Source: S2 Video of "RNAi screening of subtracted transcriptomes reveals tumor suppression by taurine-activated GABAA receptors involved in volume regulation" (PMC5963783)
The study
The authors screen shRNA libraries in mouse embryonic fibroblasts (MEFs) for genes that affect growth without anchoring to a surface. They follow up some hits by filming how living fibroblasts respond to taurine, to related drugs and to hyposmotic shock.

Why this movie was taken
It is the taurine treatment of attached DKO MEFs, which lack the G1/S checkpoint proteins pRb and p107 and do not carry the RAS V12 oncogene. Other movies show hyposmotic shock, a GABA A receptor agonist, antagonists and other genotypes. Cells sit on poly-D-lysine-coated glass and are loaded with calcein-AM, a green fluorescent dye that labels the cytosol. The chamber is continuously perfused with saline (ACSF); taurine is given at 500 µM according to the figure legends. Single panel, fluorescence time-lapse; the methods give one image every 25 s. No clock or scale bar is visible in the frames supplied, and the frame at which taurine arrives is not stated.

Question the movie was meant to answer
Do the shape of attached cells and the distribution of the cytosolic dye change during taurine exposure, and if so how, when and where?

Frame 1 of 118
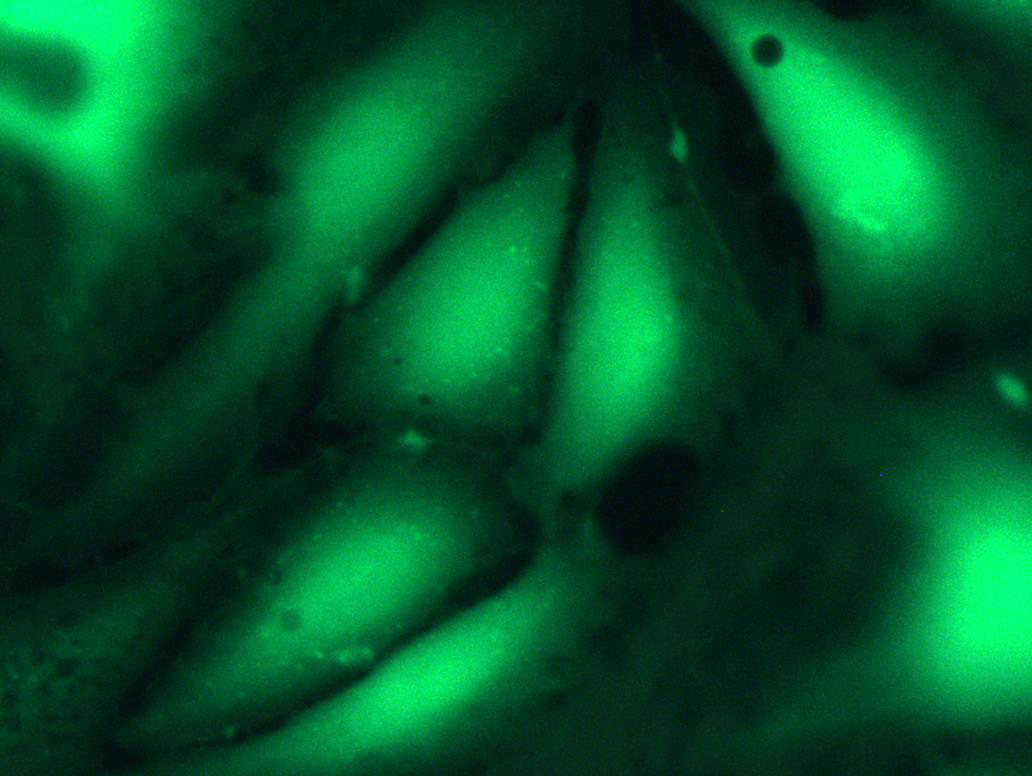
These attached DKO fibroblasts are well spread and holding their volume, with intact membranes. Their esterases have cleaved calcein-AM into a charged dye that the cytosol retains. Each cell is an elongated spindle or wedge, brightest over its thick central body, probably around the nucleus, and fading into thin, adherent margins; in what looks like a widefield image, brightness mostly follows cell depth as well as dye load. Neighbours lie close together, separated by narrow dye-free gaps, and one fine process with a small swelling runs between cells. Bright puncta are probably dye trapped in vesicles, while small round dye-free spots suggest vacuoles or lipid droplets. The large dark oval could be a cell-free gap or a big vacuole.

Attached fibroblasts keep this shape by balancing adhesion and actomyosin tension against osmotic pressure, which ion and organic-osmolyte transport sets. Taurine is such an osmolyte: in other cells it enters by Na+-coupled transport, leaves through volume-regulated anion channels, and can open GABA A or glycine receptor chloride channels. The experiment asks whether 500 µM outside disturbs that balance in cells lacking pRb and p107. I see no obvious rounding or clear blebs, so this frame serves as the starting reference, although taurine's arrival time is unknown.

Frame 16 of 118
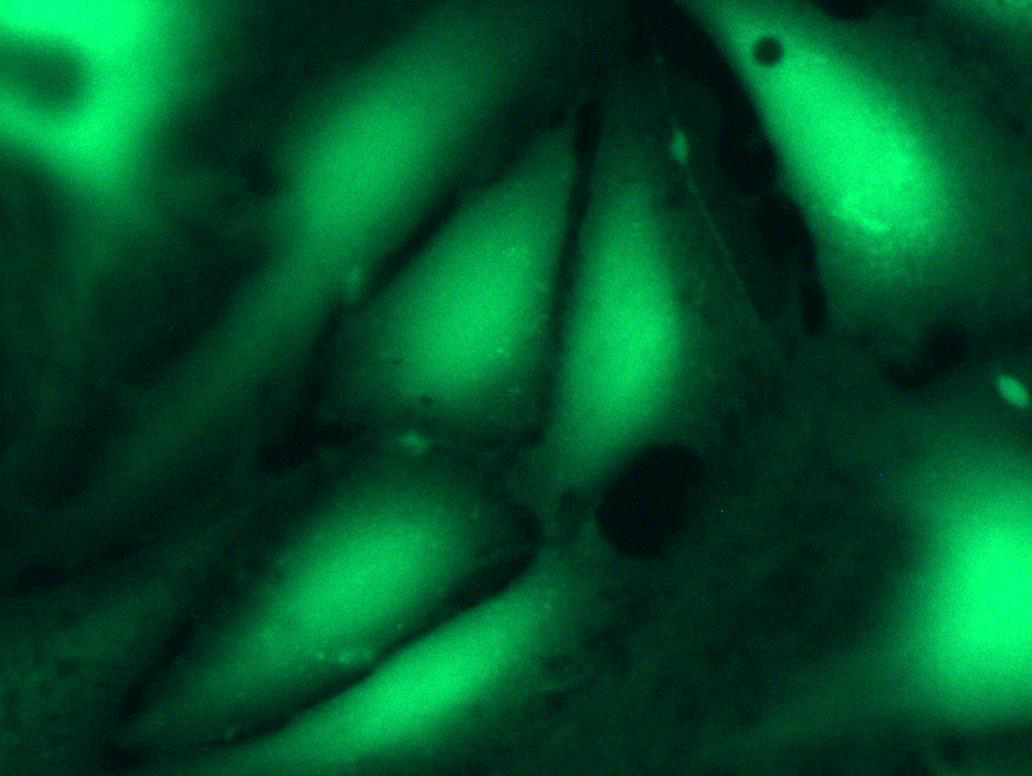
The fibroblasts hold their volume and attachment over these roughly six minutes (15 intervals at 25 s). Cell bodies keep their spindle and wedge outlines, the gaps between neighbours neither close nor widen, and the fine beaded process stays strung in place. No cell rounds up or blebs, and calcein stays concentrated over the thick cell centres, so the membranes remain tight to the dye. Either taurine has not yet reached the cells, or any uptake or chloride flux it causes is too small, or too well compensated, to move enough water to reshape them.

The change is inside the cells: the bright puncta soften and become fewer, and the pale round inclusion in the lower wedge-shaped cell gradually fades. Vesicles and vacuoles may be moving or losing contrast with the cytosol, but a slight focus drift would blur such small structures together, so this is weak evidence of a taurine response. The large dark oval keeps its size and outline, which fits a stable cell-free gap but does not rule out a vacuole.

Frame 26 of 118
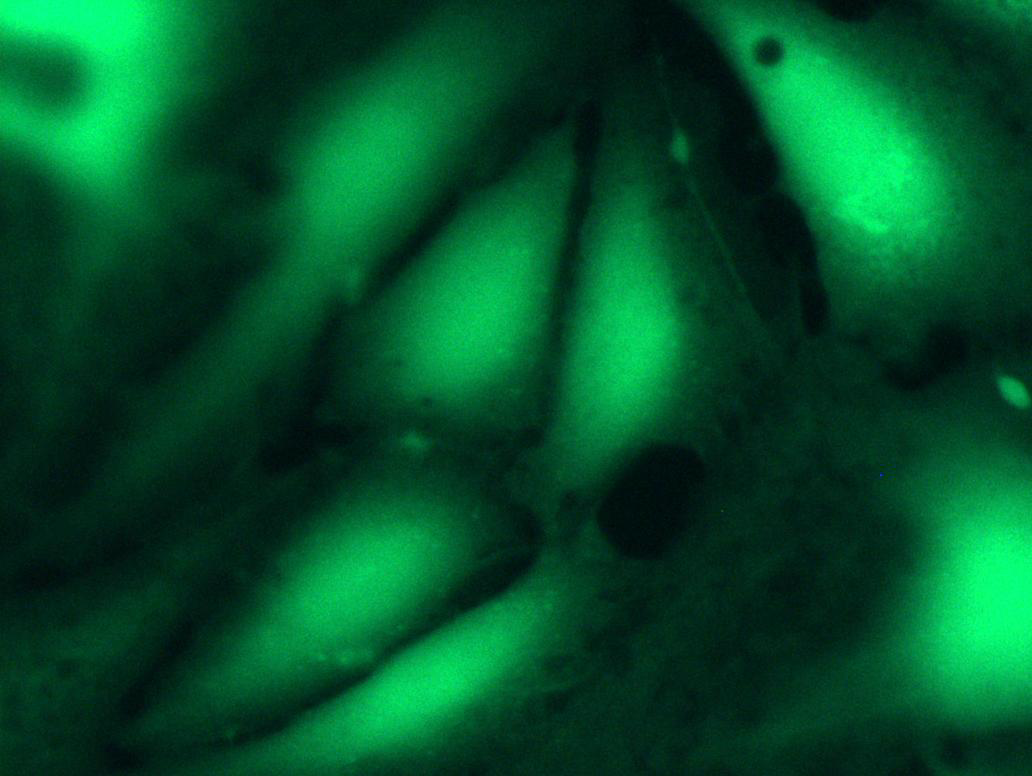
The fibroblasts still keep their volume and attachment about four minutes on (10 intervals at 25 s). The spindle and wedge bodies hold their outlines, none rounds up or blebs, and calcein stays concentrated over the same thick cell centres without a clear loss or redistribution. If taurine has arrived, any uptake or chloride flux has not moved enough water to overcome cell adhesion and cortical tension. If it has not, this simply extends the baseline.

The only hint of activity is at a cell margin: a faint, thin streak becomes visible in the narrow gap between the two lower cells. It could be a fine protrusion or thin lamella carrying little dye, which attached fibroblasts make routinely, but a small focus change could also reveal an existing one. Puncta in the upper wedge-shaped cell fade further while those near the lower cell's edge persist, so vesicle movement and focus drift both remain possible.

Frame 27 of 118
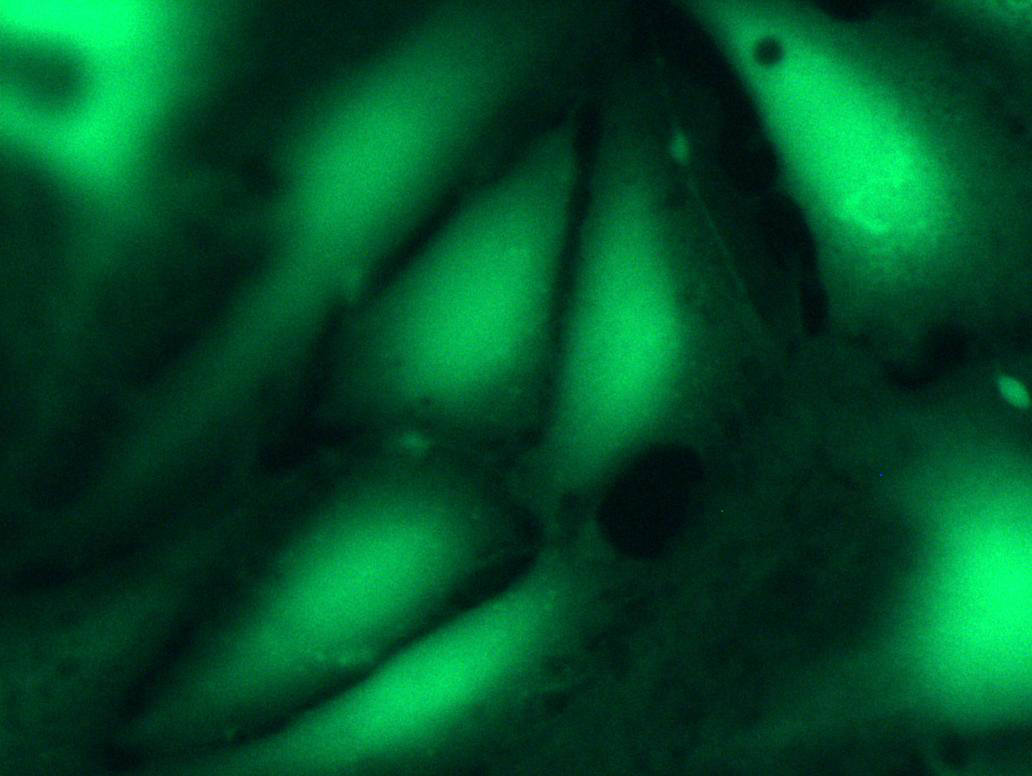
The fibroblasts do not visibly change shape or volume over this single 25 s interval. Their spindle and wedge bodies keep the same outlines, the gaps between neighbours stay open to the same width, and calcein remains concentrated over the thick cell centres. No bleb or rounding appears. Nearly all the bodies dim together by a few per cent in this one step, however. A loss so small, sudden and widely shared is more likely extra bleaching or a focus change than leakage starting in several cells at once. Because taurine's arrival time is unknown, this cannot distinguish continued baseline from a delayed or well-compensated response.

The fine beaded process stays in place with its swelling, although its thread looks fainter. The streak in the gap between the two lower cells, which I noted earlier as a possible protrusion, is also harder to see now, so it is better treated as a focus-dependent detail than as new membrane activity. A slight focus shift probably accounts for both, since the larger cell bodies hold steady in shape.

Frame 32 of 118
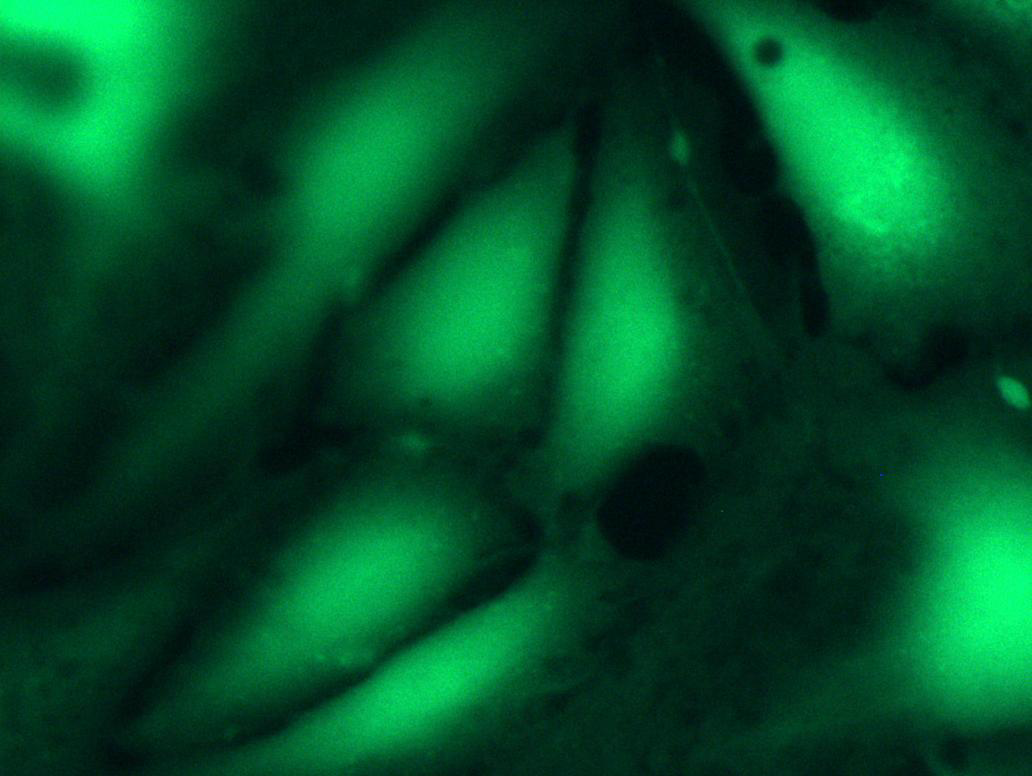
The fibroblasts remain spread and hold their volume over these two minutes (5 intervals at 25 s). None rounds, blebs or draws back from its neighbours, and calcein stays over the same thick cell centres without a sudden loss, so there is still no sign of net water movement large enough to reshape an attached cell. With taurine's arrival unknown, this still fits either baseline or a well-compensated exposure.

The lower wedge-shaped cell again shows the thin streak along its edge, in the gap facing its neighbour, and it persists through the last few images. The thread of the beaded process sharpens over the same period. Since two distant structures faded together and have now returned together, a small focus change is the likelier cause than new protrusion. The streak is probably an existing thin membrane fold, lamella edge or retraction fibre holding little dye, although slight ruffling of that margin cannot be excluded.

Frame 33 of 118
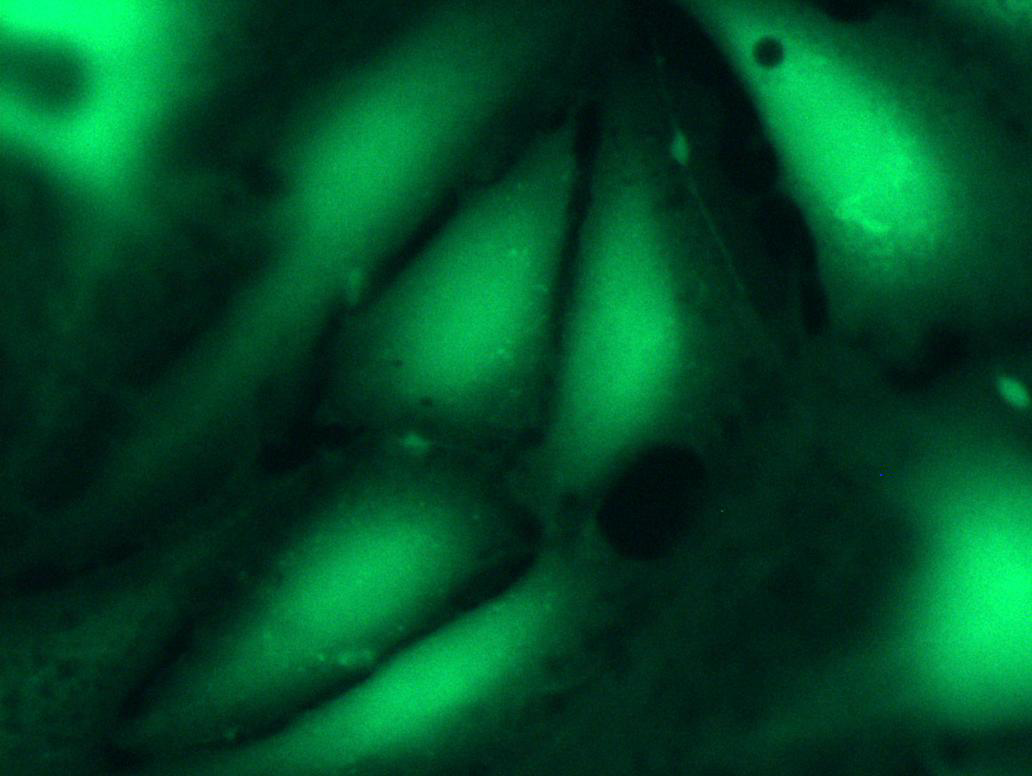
The fibroblasts do not measurably change shape or volume over this 25 s interval. The spindle and wedge bodies, the gaps between them and the large dark oval keep their outlines, and calcein stays over the same thick centres, so there is still no sign of swelling or shrinkage. Most bodies again dim by a few per cent in one step. The dimming coincides with a shift of focus, so brief extra illumination bleaching the dye, or the refocus itself, is likelier than leakage.

Puncta reappear at once in both wedge-shaped cells, small dye-free spots return near the base of the upper one, and a bright patch sharpens in the large cell beyond the beaded process. Vesicles are unlikely to form or fill simultaneously in separate cells this fast, so the focal plane has probably shifted onto existing compartments, perhaps endolysosomes, vacuoles or lipid droplets. The puncta I described as becoming fewer were therefore probably out of focus, not lost.

The streak between the two lower cells fades while the beaded thread stays clear, so the two need not move together as I suggested. The streak may lie at a different height, though a brief ruffle remains possible.

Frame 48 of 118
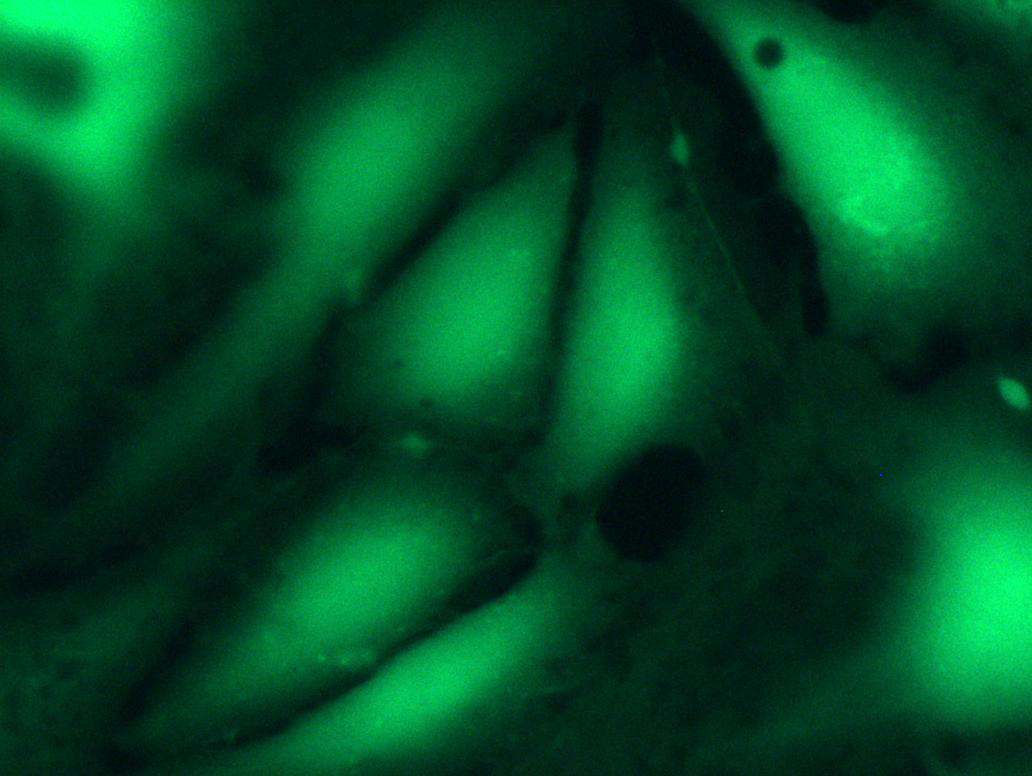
The fibroblasts keep their volume and attachment over about six more minutes (15 intervals at 25 s). Their spindle and wedge bodies neither round nor bleb, the gaps between neighbours stay open, and calcein remains over the same thick centres without a clear loss. If taurine is present, any osmolyte or chloride flux is still too small or too well balanced to reshape these cells visibly.

The one local change is at the edge between the two lower cells. The thin streak returns gradually in the part of the gap nearest the dark oval and persists to the end of the interval, while puncta in the upper wedge-shaped cell soften. A lamella or ruffle holding little dye may be creeping into the gap, driven by routine actin turnover. However, the streak has come and gone before, and the softening puncta suggest the focus has shifted again, so this remains weak evidence of protrusion and no evidence of swelling.

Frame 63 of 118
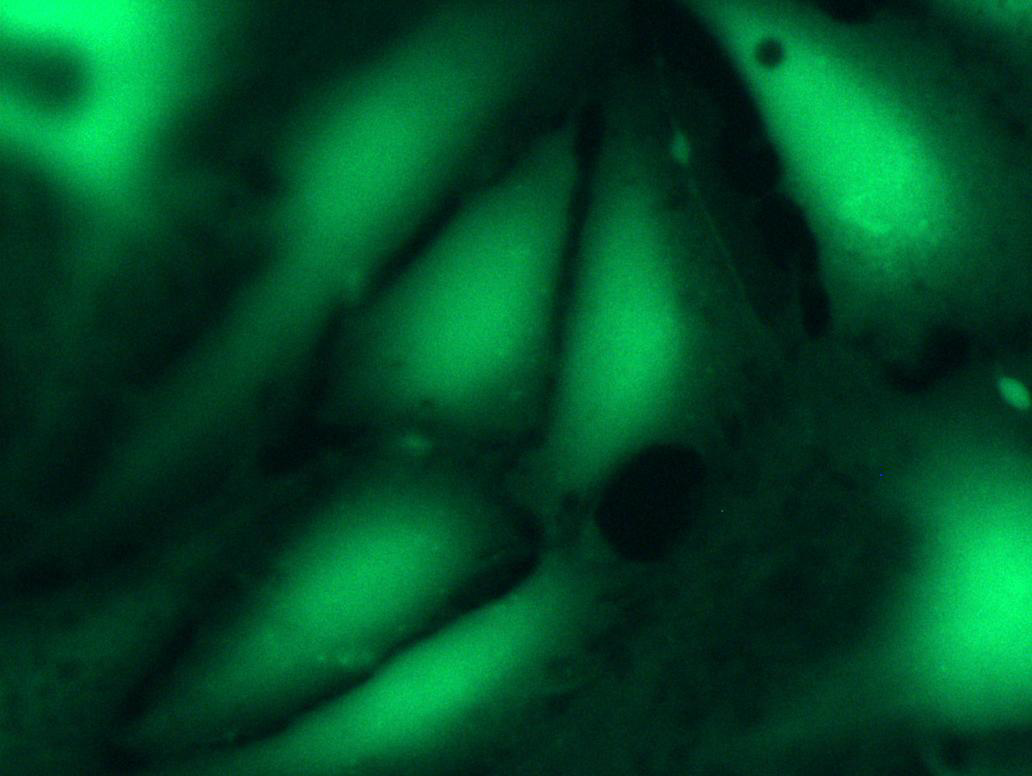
The fibroblasts remain spread and hold their volume over about six more minutes (15 intervals at 25 s). The spindle and wedge bodies neither round nor bleb, their neighbours stay the same distance away, and calcein stays over the same thick centres without a sustained loss. Now about 26 minutes in, roughly halfway through the movie, the cells still show no visible response. If taurine is already present, its uptake or any chloride current is probably too small, or too well offset by other ion and osmolyte transport, to move enough water to reshape them; if it arrives later, this is a long, stable baseline.

The streak between the two lower cells becomes fainter without the gap narrowing, so the lamella I suggested was creeping into it gains no support. Puncta in the upper wedge-shaped cell and the thread of the beaded process also soften, which fits another slight focus shift better than vesicle loss or retraction.

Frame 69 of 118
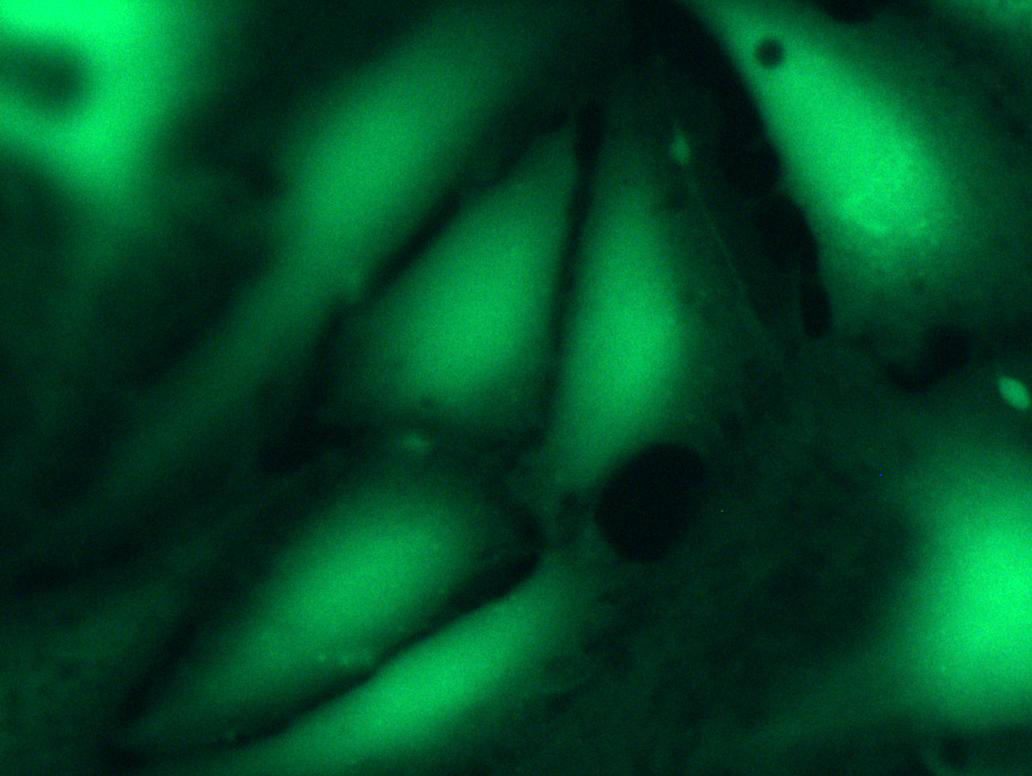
The fibroblasts still hold their volume and attachment over these two and a half minutes (6 intervals at 25 s). None rounds, blebs or pulls away from its neighbours, and calcein stays over the same thick cell centres without a lasting gain or loss. Just under half an hour in, this continued stability means that any taurine-driven osmolyte or chloride flux, if taurine is present, is not moving enough water to reshape these adherent cells.

The changes at the thin margins are slight. The swelling on the beaded process looks fainter while its thread remains in place, so some cytosol may have moved along it, though a small focus shift would dim it too. The streak between the two lower cells stays weak and the gap stays open, again giving no support for an advancing lamella. The bright puncta along the lower wedge-shaped cell's edge keep their positions, which suggests that these compartments, probably vesicles, are not being rapidly transported or swelling.

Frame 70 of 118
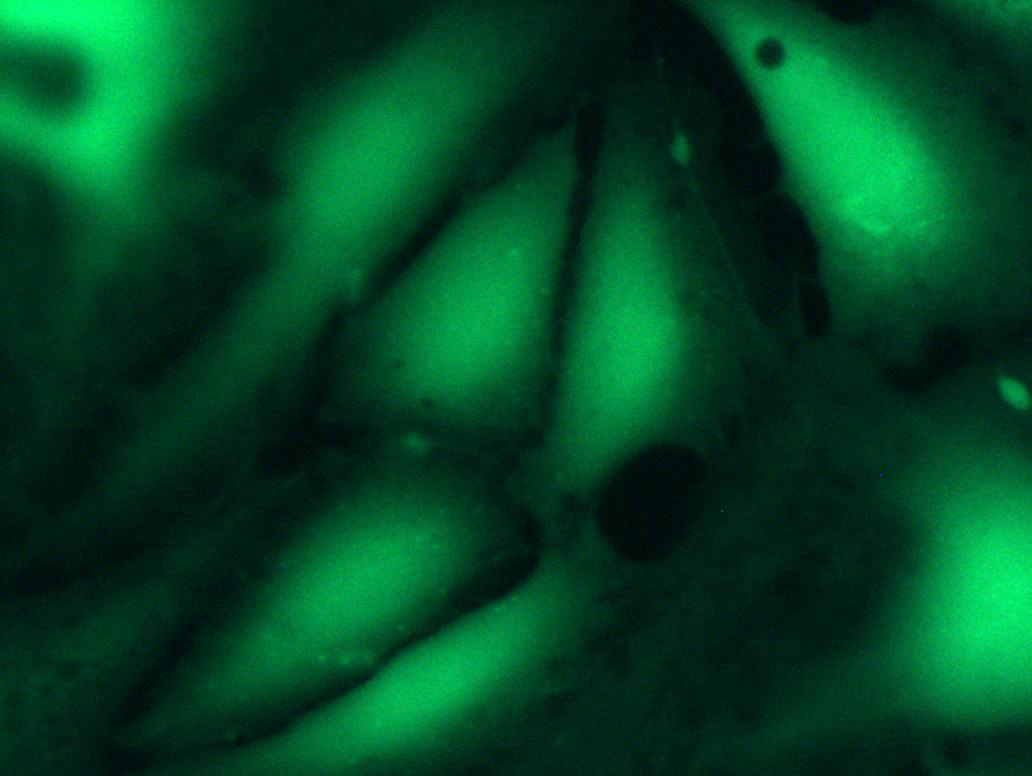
The fibroblasts do not visibly change shape or volume over this 25 s interval. Their bodies keep the same outlines, the gaps between neighbours stay open, and calcein stays over the same thick centres, including in the bright cell beyond the dark oval, whose broad, dim surroundings show no advancing or retreating edge. The bodies dim together by about 3–5% in this one step, in time with a focus shift. Extra bleaching light or the refocus itself explains that better than dye escaping from many cells at once, and there is no sign of net water movement, whether or not taurine has arrived.

Fine structures sharpen together in separate cells: puncta and small dye-free spots return in the upper wedge-shaped cell, more puncta stand out in the lower one, and the swelling of the beaded process becomes crisper. As before, a focus shift onto existing vesicles, vacuoles or lipid droplets explains this better than cells filling compartments simultaneously. The fainter swelling in my last note was therefore probably also a focus effect, not cytosol moving along the process.

